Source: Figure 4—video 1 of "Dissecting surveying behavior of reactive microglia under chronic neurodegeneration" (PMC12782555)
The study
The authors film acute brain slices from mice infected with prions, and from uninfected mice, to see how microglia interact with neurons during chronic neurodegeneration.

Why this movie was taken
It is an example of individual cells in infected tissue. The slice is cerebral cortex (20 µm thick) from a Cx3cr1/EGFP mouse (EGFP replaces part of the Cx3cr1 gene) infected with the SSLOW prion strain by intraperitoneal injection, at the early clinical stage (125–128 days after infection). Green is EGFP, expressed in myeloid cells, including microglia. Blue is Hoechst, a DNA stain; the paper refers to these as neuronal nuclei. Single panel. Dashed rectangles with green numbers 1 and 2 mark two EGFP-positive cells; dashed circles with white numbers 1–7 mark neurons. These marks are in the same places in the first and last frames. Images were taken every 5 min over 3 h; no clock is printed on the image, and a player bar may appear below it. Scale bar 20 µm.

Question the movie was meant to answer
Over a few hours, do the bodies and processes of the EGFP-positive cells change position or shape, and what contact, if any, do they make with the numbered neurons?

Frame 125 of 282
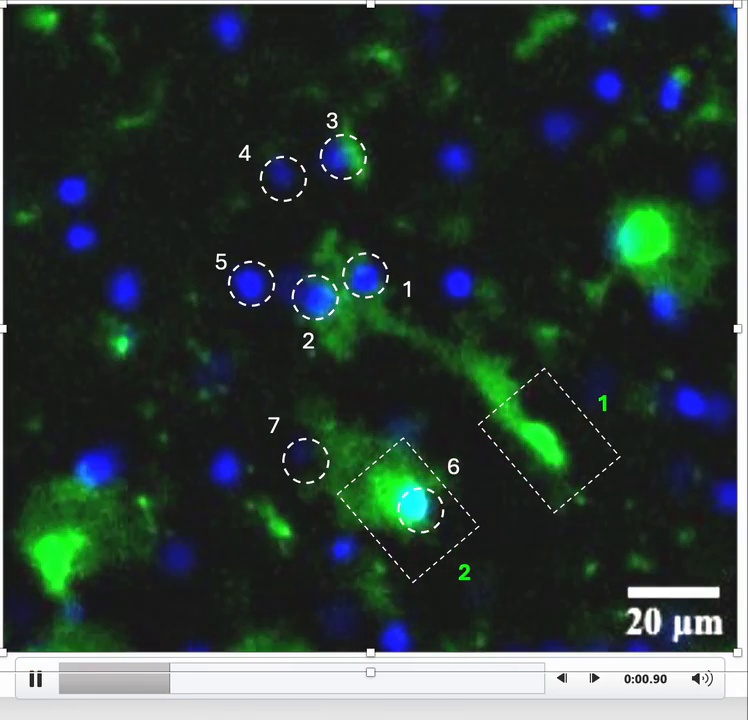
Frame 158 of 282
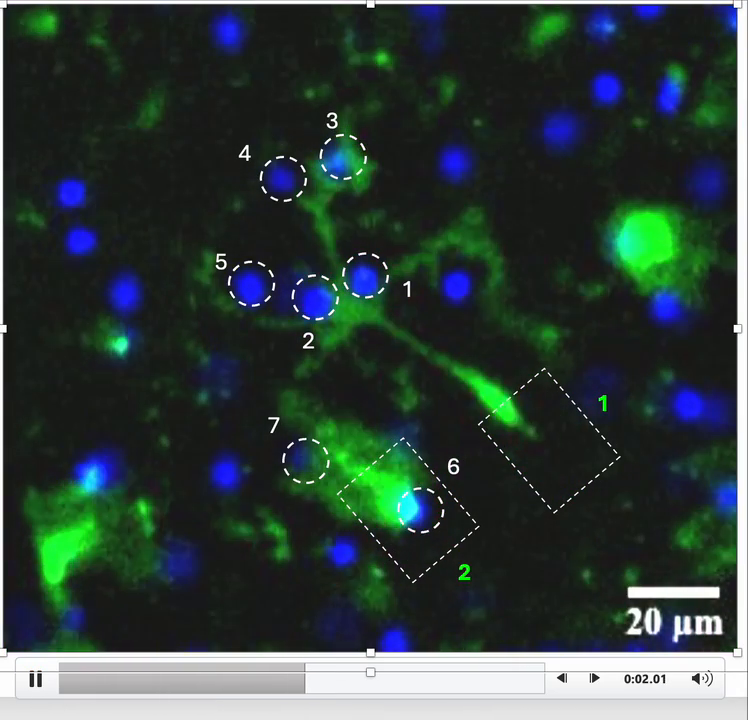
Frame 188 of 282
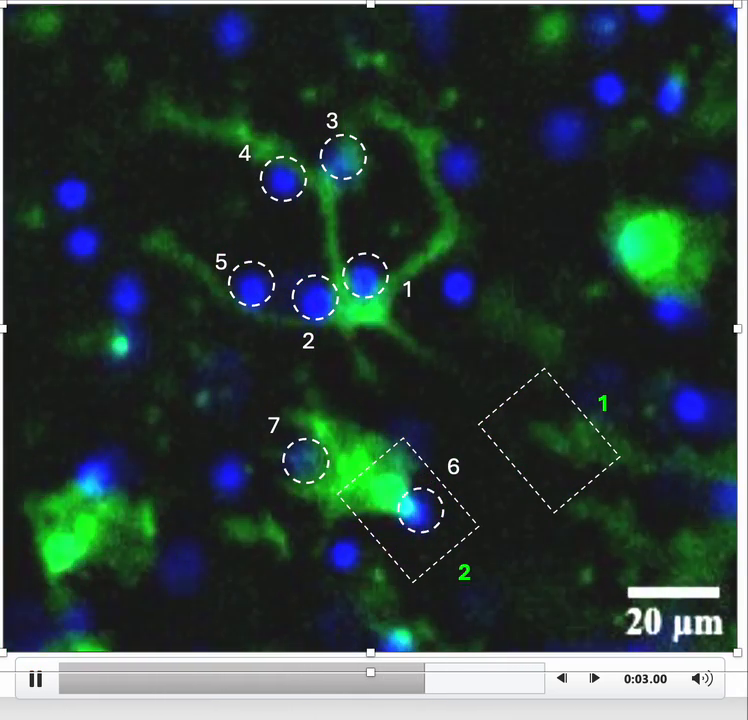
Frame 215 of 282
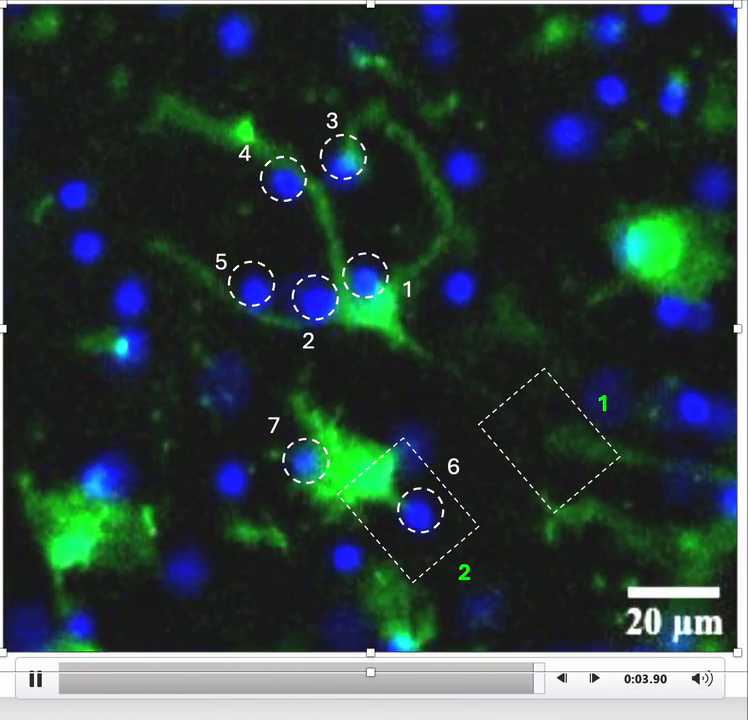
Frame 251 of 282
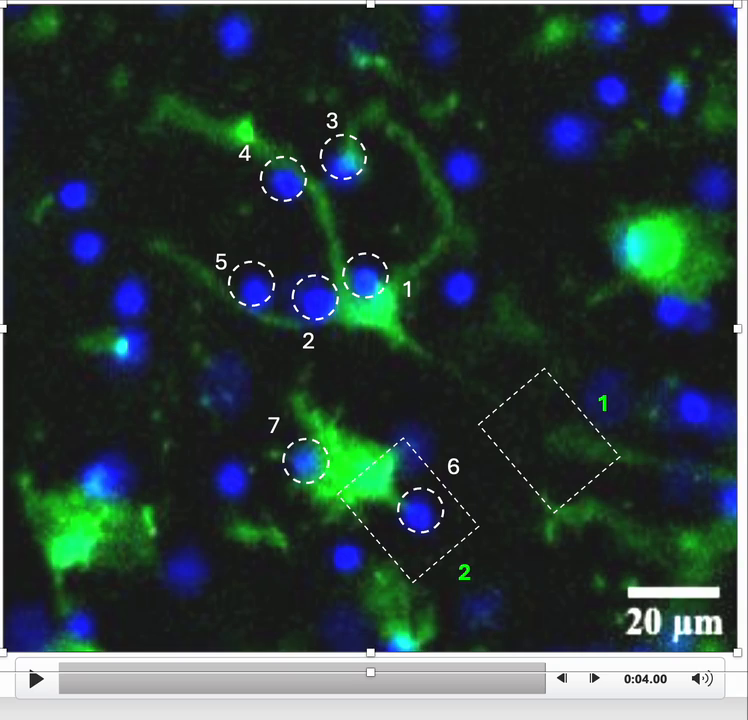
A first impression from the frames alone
Cell 1 builds its new arbor at the destination before its body arrives, and switches from a poorly branched to a branched form within 3 h. Seen: the tip at neurons 1 and 2 splits into branches toward neurons 3/4, past 5 and around an unnumbered nucleus (frames 129-158) while the body is still about 30-40 µm away. The body then slides into that hub (frames 165-172), and several of the same branches persist to the end. The cell starts as a rod with a fan and ends as a compact body with long branches. Inference: the distal hub acts as the future cell centre, so relocation transfers the body into a pre-made territory. 'Amoeboid', 'rod' and 'branched' forms in fixed prion tissue could then be phases of one motility cycle rather than separate cell classes.

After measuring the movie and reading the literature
Microglia branches first, then moves its body in
In a slice of prion-infected mouse brain, one immune cell grew a branched outpost around two distant nuclei and about 50 minutes later slid its whole body roughly 45 µm into it, keeping three of the branches already there.

First, what could not be tested: there are no z-stacks or membrane marker, the movies are the authors' chosen examples, and branch survival was measured in one cell.

Cell 1 begins as a bright rod with a diffuse fan. The fan reaches neurons 1 and 2 at 35 min and thins into a trunk ending in short processes. From about 65 min longer branches grow west past neuron 5, north toward neuron 3, and north-east around an unnumbered nucleus. At 85 min they total roughly 170 µm by a threshold-dependent skeleton, while the body is still about 45 µm away. Between 90 and 110 min the body slides along the trunk into the branch point, at up to about 15 µm per 5-min frame, and stays for the last 70 min. Three branches keep their bearings to the end. Against full survival, crossings close to the hub fall from eight to three, total length falls after arrival, and the north branch's far end is remodelled.

Artefacts do not explain it. Frames advance regularly, drift is at most about 1.5 µm, and no green cell or extra nucleus is seen at the hub beforehand, though depth overlap remains possible.

The order was seen in 3 of 6 relocating cells scored by eye: cell 1, the lower cell of Figure 4-video 4, which jumps about 14 µm into its hub at 105 min, and cell 1 of Figure 5-video 3, over a shorter distance. In Figure 4-video 3 one body passes through its fork and another cell has no distinct hub; in Figure 4-video 2 the body follows a fan closely. Sampled uninfected frames show no comparable moves.

The best reading is stepwise migration with a branched leading process. The hub became a lasting centre in 2 of 3 hub cells; the Figure 4-video 4 cell left at once, so 'pre-made territory' is not a rule. Change from rod to branched within 3 h is seen in cell 1; that fixed-tissue classes are phases of one cycle is untested, as are force, cue and cause.

The paper reports process extension followed by body movement and likens it to embryonic microglia. Figure 4a shows the branched hub before arrival, but its legend describes envelopment and branch extension as simultaneous, and morphology was averaged over 3 h per cell. What is left as new is the order and the surviving branches; the closest embryonic paper was not opened.

Deciding test: score unselected cells in 3D for branches that precede the body, survive it, and predict where it stops.

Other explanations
1. The branches belong to a second microglia at neurons 1/2 (about 5%). For: 10X objective, 10 planes at 2 µm, so depth overlap is possible; a separate green spot at neuron 3 exists from frame 1. Against: no green cell or extra nucleus at the hub beforehand; the hub appears at the end of the fan; the trunk is continuous for over 50 min; one body afterwards.
2. Focus change reveals an existing arbor (about 3%). For: some nuclei brighten late. Against: tips visibly grow frame by frame and nearby nuclei stay in place.
3. The branches arise as the fan collapses around obstacles such as nuclei, rather than as arbor building (about 50%; compatible with the main explanation). For: first contact is a diffuse sheet that thins into strands, and similar fans split in other movies. Against: west, north and north-east branches keep growing after the sheet has gone.
4. Slice-injury response in a 20-µm slice (cannot exclude as a contributor). Against as the whole cause: no comparable moves in the sampled uninfected frames, one movie.

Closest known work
Nearest opened: PMC12782555 itself; same cell, process extension then body translocation. Left as new: most of the branching precedes body arrival, three branches survive it, and one cell goes from rod to branched.
PMC13365027 (opened): same group, aged mice; mobile microglia that mostly stay ramified; no branch-before-body order in the passages seen.
PMC7982483 (review, opened): cites embryonic slice imaging by Swinnen 2013; no pre-built arbor in the passages seen.
Smolders et al. 2017 (known only through PMC12782555, not opened): embryonic microglia alternate process extension and body translocation. Closest mechanism; it may already describe branching ahead of the body.
PMC9674339 (abstract only): zebrafish microglial branches and centrosome in engulfment; different event.
PMC7490296 (abstract only): neurons extend a leading process, then move the cell body; same two-step logic, different cell.

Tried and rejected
Splices or repeated frames: only 5-min image changes found. Drift: too small. Second cell at the hub: no body or extra nucleus seen before arrival, no z-stack available. Hub as a lasting home in general: contradicted by the fig4-video4 lower cell. Universal hub: absent or bypassed in 3 of 6 cells. Full arbor survival: contradicted by pruning from 8 to 3 crossings. Automated tracking of the fig4-video4 cell jumped to another cell after 120 min, so only earlier points were used. Skeleton tip counts were too noisy to use. Nine searches on titles and abstracts found no report of this exact sequence.

